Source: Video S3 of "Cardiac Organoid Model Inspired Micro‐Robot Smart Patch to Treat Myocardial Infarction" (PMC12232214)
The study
The authors expose human cardiac organoids (HCOs) to hypoxic, acidic medium as a model of the environment after myocardial infarction. They test eggshell microparticles (ESMP, calcium carbonate on one side and protein membrane on the other) combined with exosomes (Exo) from human mesenchymal stem cells.

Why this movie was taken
It is the combined-treatment condition of a set of three; the others are maintenance medium and untreated acidic medium, both under hypoxia. The opening label reads "20% O2-Normal"; the closing label reads "0% O2-AM+ESMP+Exo-1h", meaning one hour without oxygen in acidic medium (AM) with ESMP and exosomes. The view appears to be transmitted light, with no fluorescent marker mentioned. A stopwatch is printed at lower left, 00:00.00 in the first frame and 00:59.69 in the last (apparently minutes:seconds); it may restart between conditions, and the one-hour incubation is not itself counted on it. Whether both parts show the same organoid is not stated. Scale bar 500 µm.

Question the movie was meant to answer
How does the organoid's beating, in frequency and amplitude, compare between the starting condition and after one hour of hypoxic, acidic incubation with ESMP and exosomes?

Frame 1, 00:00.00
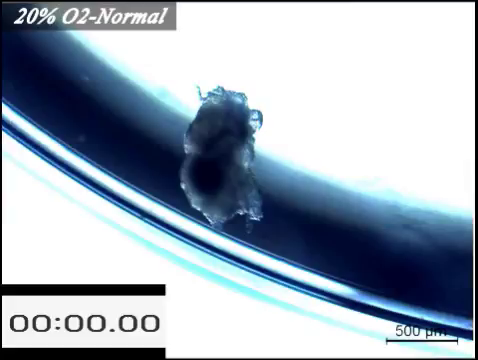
The organoid is a self-assembled human cardiac tissue about 1 mm long and half as wide, and its cardiomyocytes are expected to beat without nerves or an external pacemaker. In such tissues, spontaneously depolarising cells usually set the rhythm, and gap junctions spread each action potential. Calcium entering the cytosol then lets myosin pull on actin, so rate reports pacemaking and conduction, while amplitude reports the force of shortening against the tissue's stiffness.

The experiment asks whether that machinery survives an infarct-like hour. Lack of oxygen cuts mitochondrial ATP, and acid, as known from other heart preparations, weakens calcium binding to troponin and slows calcium handling. The calcium carbonate of ESMP could neutralise acid, while the exosomes probably deliver protective signals.

Here the organoid is at its 20% oxygen baseline, before any insult. It is one coherent, lobed mass with a ragged translucent margin and a small clear, cyst-like bulge on one flank. The very dark patch in one lobe is where least light gets through, probably thick, densely packed tissue; transmitted light alone cannot tell this from a dying core. A single frame cannot show beating or its phase, so this outline serves as the reference for later contractions.

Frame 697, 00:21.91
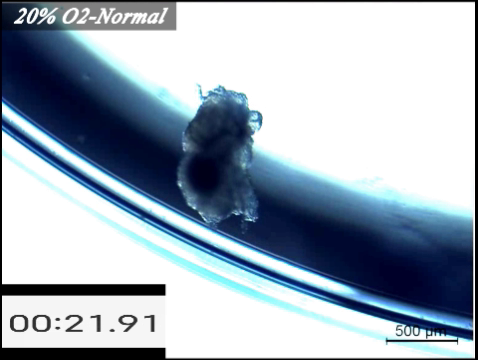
The organoid beats steadily at its oxygenated baseline, about eleven times in these 22 seconds, or roughly 30 beats per minute. In each beat both ends and the clear bulge jerk toward the flank opposite the bulge by up to about 20 µm, while the waist moves about 10 µm and the well wall stays still. The tissue therefore bows as it twitches. The bulge side moves further than the facing flank, so the upper lobe probably narrows as well as shifts. Each jerk is over within about a third of a second, then the tissue creeps back to its resting place over the next second or so.

A brief, all-over twitch with slower recovery fits one pacemaker rhythm spread through gap junctions, with calcium release driving shortening and matrix recoil restoring length. Which cells set the pace cannot be seen.

A separate, slow change lies beneath the beats: the resting position of the lower lobe's free end pivots by about 25 µm, while the bulge end hardly moves. Repeated twitches may be walking a loosely held organoid round, though settling would look similar. This pivot is not contraction amplitude.

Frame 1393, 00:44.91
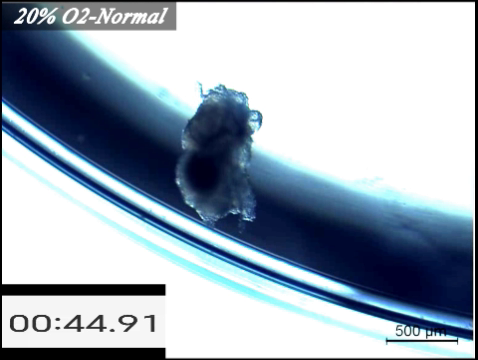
The organoid keeps beating at its oxygenated baseline, with about eleven further twitches in 23 seconds and no pause, so the rate holds near 30 per minute. The whole tissue still jerks to the same side each time and returns, with both ends moving up to about 20 µm and the waist about half that. A stable rhythm and a repeated direction suggest that one pacemaking region keeps control and that the same muscle does the pulling. The movement caught varies from beat to beat, but each twitch is so brief that this probably reflects when it was sampled more than a changing force.

The resting posture continues to pivot weakly beneath the beats, the lower free end shifting by another 15 µm or so while the bulge end stays in place. The upper lobe's internal fold also changes contrast, which could come from beat phase or slight tilt.

The hypoxic, acidic treatment has not yet appeared, so this is healthy pacemaking and contraction, not injury or rescue.

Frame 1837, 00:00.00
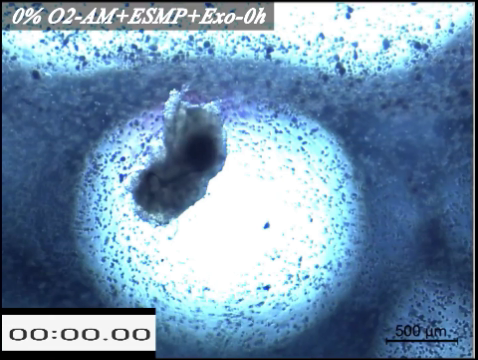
The organoid has now been moved from its oxygenated baseline to the start of the infarct-like challenge (0 h), so this view shows the tissue before acid and lack of oxygen have had much time to act. It beat until the baseline ended, with about seven more twitches in the last 15 seconds and a whole-minute rate of about 29 to 30 per minute. The slow pivot of its resting position had nearly stopped, adding only about 4 µm at the free end.

This is probably the same organoid, turned and bent: the dark patch again lies next to the ragged end, with a folded lobe opposite, and total length is still about 1 mm. The bend should be read as handling or a new viewing side, not contracture. The clear bulge is not evident and may be hidden. The dark patch persisting under different lighting supports a dense region within the tissue.

The scattered specks are presumably ESMP, whereas exosomes are too small to see. Carbonate can begin neutralising acid on contact, but exosome uptake probably takes longer, so no rescue can be inferred yet. One view of the new stage cannot show beating.

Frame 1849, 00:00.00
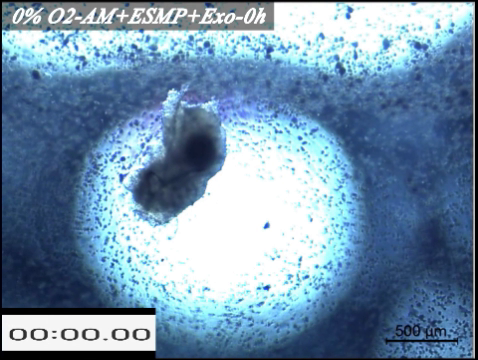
The organoid's ragged end sways sideways within less than half a second at the start of the challenge. The pale strands on one flank and the tuft on the other move the same way, toward the strand side, by roughly 10 µm, so this end is carried across more than it is narrowed. The surrounding specks stay still, which argues against stage drift or bulk flow.

A movement this quick, confined to the tissue, fits one half of a heartbeat. Either cardiomyocytes are pulling the thin end over as calcium rises, or they are letting go and the stretched tissue is recoiling. One swing in one direction cannot tell these apart. The denser tissue around the dark patch probably moves less because it is thicker and stiffer, or because it acts as the hinge.

The stopwatch still reads zero although the tissue is moving, so it cannot time this swing or give a rate. If it is part of a beat, it shows that contractile function is present at 0 h, not that ESMP and exosomes have protected the tissue.

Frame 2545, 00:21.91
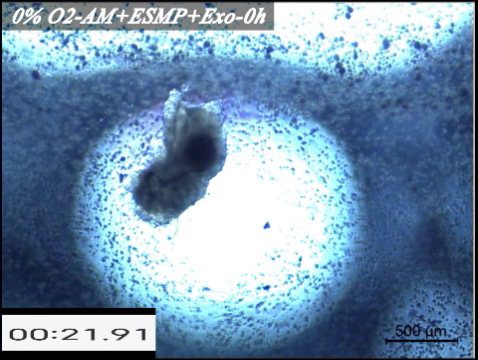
The organoid beats rhythmically at the start of the challenge, with about eleven cycles in the first 22 seconds, close to 28 per minute and only slightly slower than at baseline. In each cycle the ragged end snaps toward its dark-patch flank within about a third of a second, stays there for most of a second, then slips back and creeps toward the strand side until the next beat. The fast onset and slower return suggest that the swing toward the dark patch is contraction and the return is relaxation; the first sway toward the strands was therefore probably recoil.

The thin tufts move about 12 µm and the dense core about 7 µm, while the specks stay still. Motion is smaller than at baseline, but the organoid lies in a new posture, so this need not mean weaker force.

Many contractions have two peaks, about 0.7 s apart, with partial release between them. Paired action potentials could cause this, as could two regions shortening one after the other. Acid or hypoxia may already disturb rhythm, but repositioning or temperature could too. Credit for ESMP or exosomes cannot be judged here.

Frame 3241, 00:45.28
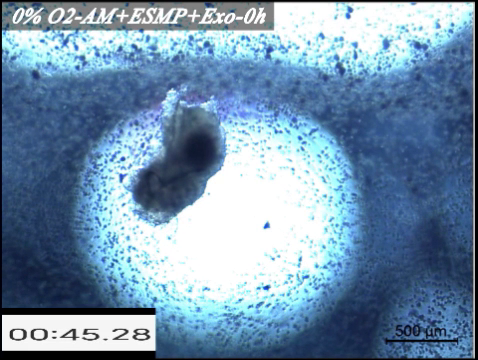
The organoid goes on beating without pause, adding about ten cycles in this interval at the same rate of 27 to 28 per minute. The ragged end is now near the strand side, its relaxed position just before another contraction, so its shift since the last view is a change of beat phase and not a new posture. The tufts still swing by about 12 µm and the denser core by about 7 µm, with no clear decline.

Many contractions still come as two peaks, so whatever splits them is a lasting feature of this rhythm and not a single disturbance at the start. A second depolarisation soon after the first would do this, and so would delayed conduction into part of the tissue; a calcium or voltage dye would be needed to choose.

The projected area barely differs between the two phases, so much of what is visible is bending and whole-tissue displacement, which measures force only indirectly. The tissue remains coherent and relaxes fully between beats, giving no sign of energy-starved contracture. These movements are a starting reference, not evidence of rescue.

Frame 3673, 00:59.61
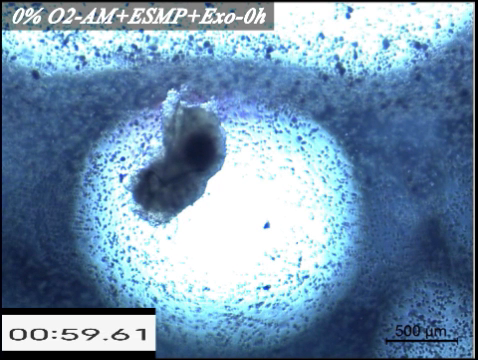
The organoid is still beating at the end of its first minute in the challenge, with about seven more cycles in the last 14 seconds. Rate and swing are unchanged: the minute contains about 28 cycles, each carrying the thin tufts about 12 µm and the dense core about 7 µm, many of them two-peaked. The ragged end returns to the same resting place after each beat, with no net shift beyond a micrometre or two, so the slow pivot of the baseline has not resumed.

Pacemaking, conduction and calcium-driven shortening therefore all work at this stage, probably on oxygen and ATP not yet used up. Relaxation is complete each time, which needs ATP both to release myosin from actin and to pump calcium back into stores.

Nothing here separates the effect of ESMP and exosomes from the fact that the insult has only begun. The one-hour state has not yet appeared.

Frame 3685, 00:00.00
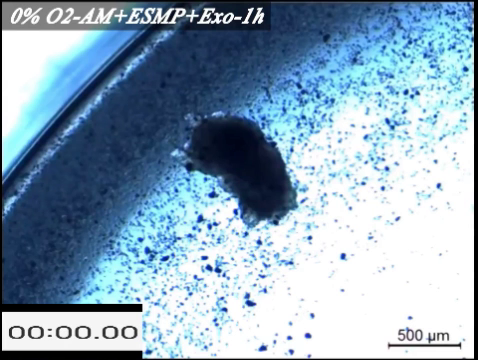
The organoid has now spent an hour without oxygen in acidic medium with ESMP and exosomes, and it is still one coherent, bent tissue about 1 mm long and just under half as wide. Its pale ragged tufts persist at one end, which supports it being the same organoid, turned over or moved nearer the well wall. The similar size gives no sign of gross contracture or disintegration, but it does not show that the cardiomyocytes are viable.

The tissue looks almost uniformly dark, hiding the earlier patch and cleft. Compaction or a thicker viewing angle could cause this, but the lighting also differs, so it should not be read as spreading death.

Specks, presumably ESMP, lie around the tissue and some appear to touch its edge, where carbonate could buffer acid locally. Glycolysis probably now supplies most of the ATP. Whether pacemaking and shortening survive needs the following views.

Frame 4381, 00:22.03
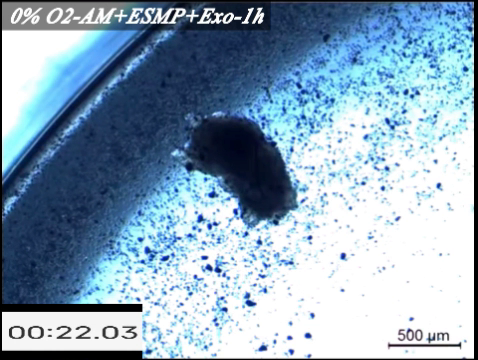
The organoid still twitches after its hour in hypoxic, acidic medium with ESMP and exosomes, but rarely and weakly. Brief jerks appear at about 0.4, 1.7, 9.3 and 13.7 s, with fainter ones of the same pattern near 3.7 and 5.0 s. In each, the pale tufts and neighbouring edge move about 3 µm one way and the opposite end about 1 to 1.5 µm, then the tissue is nearly back within a third of a second. The specks beyond it do not move, so this is tissue motion. The repeated pattern suggests the same region contracting each time.

Some cardiomyocytes therefore remain excitable, and enough are coupled to tug the whole mass. Compared with the regular beat at 0 h, the gaps are irregular and the movement several times smaller. Acid is known to lower troponin's calcium affinity and calcium release (PMC12467537), and low ATP would probably add to this. Failing pacemaker cells or blocked conduction could explain the long gaps. A new posture and particles around the tissue may also restrain it.

Twitches this short can fall between samples, so the count is a minimum. The steady outline shows no contracture. Survival of some beating is not yet proof of rescue.

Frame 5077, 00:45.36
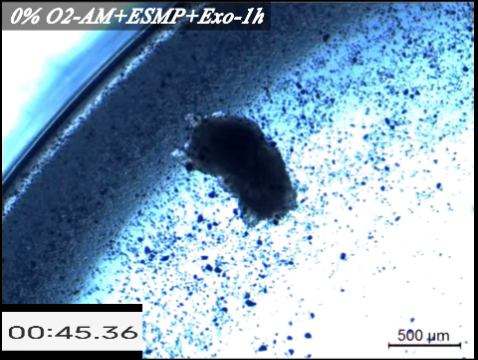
The organoid twitches only twice that can be caught in these 23 seconds, at about 29.3 and 37.0 s, with stillness in between and afterwards. Each jerk has the same form as before, the tufted end moving about 3 µm while the opposite end moves less, and the tissue settles again within about a third of a second. A particle against the inner margin moves with it by about 1 µm while free specks nearby stay put, which suggests that it rests on or sticks to the tissue.

The unchanged direction and brevity suggest that the contractile region still responds when it fires, so the long gaps look more like a failure of impulse generation or conduction than a steady fading of force. Other twitches may be too brief or too small to catch, so this remains a guess. Low ATP and acid could slow pacemaking, and the loss of coupling through acid-sensitive gap junctions is another possibility.

The tissue neither tightens nor loosens between twitches, so there is no sign of rigor-like contracture or breakup. How far ESMP and exosomes account for the remaining activity cannot be read from this interval.

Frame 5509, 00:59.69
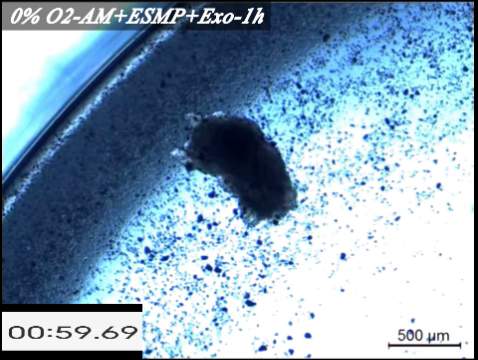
The organoid ends the recording made after its hypoxic, acidic hour still able to twitch, with jerks at about 53.7 s and at the very end, 59.7 s. They are as large as the earlier ones, about 3 µm at the tufted end, so the residual activity does not fade across this minute. At least eight clear twitches were caught in the minute, plus two fainter ones, at irregular intervals of about 1 to 17 s. Because each lasts only about a third of a second or less, the true number may be higher.

The picture is of a tissue with its contractile machinery partly working but its rhythm broken: far fewer and smaller beats than the 28 to 30 per minute of the two earlier recordings. That fits reduced calcium-driven force together with unreliable pacemaking or conduction.

Specks near the tissue, presumably ESMP, stay within a micrometre or so, and no bubbles appear; only a few far from it drift. Carbonate dissolving in acid can release carbon dioxide, so the reaction is probably slow or largely spent, or the gas stays dissolved. Local pH remains unknown. The organoid keeps its gross structure, without contracture, but protection can only be judged against the untreated acidic control.

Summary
Human cardiac organoids normally beat when pacemaking cells trigger action potentials. Gap junctions spread these, and calcium entry lets myosin shorten the tissue. Oxygen loss and acid should weaken this by limiting ATP and calcium-driven force.

The stopwatch restarts for three recordings. At the 20% oxygen baseline, the roughly 1 mm organoid twitched regularly, 29 to 30 times per minute, with its ends moving up to about 20 µm and its waist about 10 µm. Beneath the beats its free end also pivoted slowly, by about 44 µm over the minute. At 0 h of challenge it beat through the whole minute at 27 to 28 cycles per minute, the thin tufts swinging about 12 µm and the dense core about 7 µm. At least half of these contractions had two peaks about 0.7 s apart.

After one hour it made only brief, irregular twitches of about 3 µm at one end, at least eight in the minute. It showed no contracture or breakup.

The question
The movie answers the question for this organoid. Beating survives the hour but is strongly reduced. Rate falls from 29 to 30 per minute (baseline) and 27 to 28 (0 h) to at least 8 to 10 at 1 h, a minimum because such short twitches can be missed at about three samples a second. The largest movement falls from about 20 µm to 12 µm to 3 µm. These are displacements of a tissue that changed posture between recordings, so they are only a rough guide to force.

The companion recordings use other organoids. After an hour of hypoxia in maintenance medium, one beat in eight bursts about 7 s apart. After an hour in acid without treatment, another showed no repeated beat, only two isolated movements below 1 µm. That agrees with some protection by ESMP and exosomes, but the untreated organoid moved much less at its own baseline, so beats reduced to the same fraction could be lost in the noise. One organoid per condition cannot prove rescue.

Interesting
1. Contractions became two-peaked at 0 h, whereas baseline beats looked single. Paired action potentials or two regions shortening in turn could do this, and handling may matter as much as acid. I am fairly confident in the double peak, not in its cause. Calcium or voltage imaging at a high frame rate would tell.

2. At 1 h the twitches keep one size and pattern, but their gaps range from about 1 to 17 s. This hints that starting or spreading the impulse fails more than force does within a beat, although missed twitches could exaggerate the gaps. Confidence is moderate. Electrical pacing would test it: if paced beats follow faithfully, pacemaking is the weak step.

3. A dark patch appears at baseline and at 0 h, and at 1 h nearly the whole organoid is dark. The patch could be thick tissue or a poorly oxygenated core that predates the challenge; the later darkening may come from lighting or orientation. Sections stained for cell death, hypoxia and troponin, with matched illumination, would test this.

4. A presumed ESMP against the margin moves slightly with the twitches, which favours contact with the tissue. Whether it adheres and buffers acid locally is unknown. Gentle washing and pH-sensitive dye mapping would distinguish these.

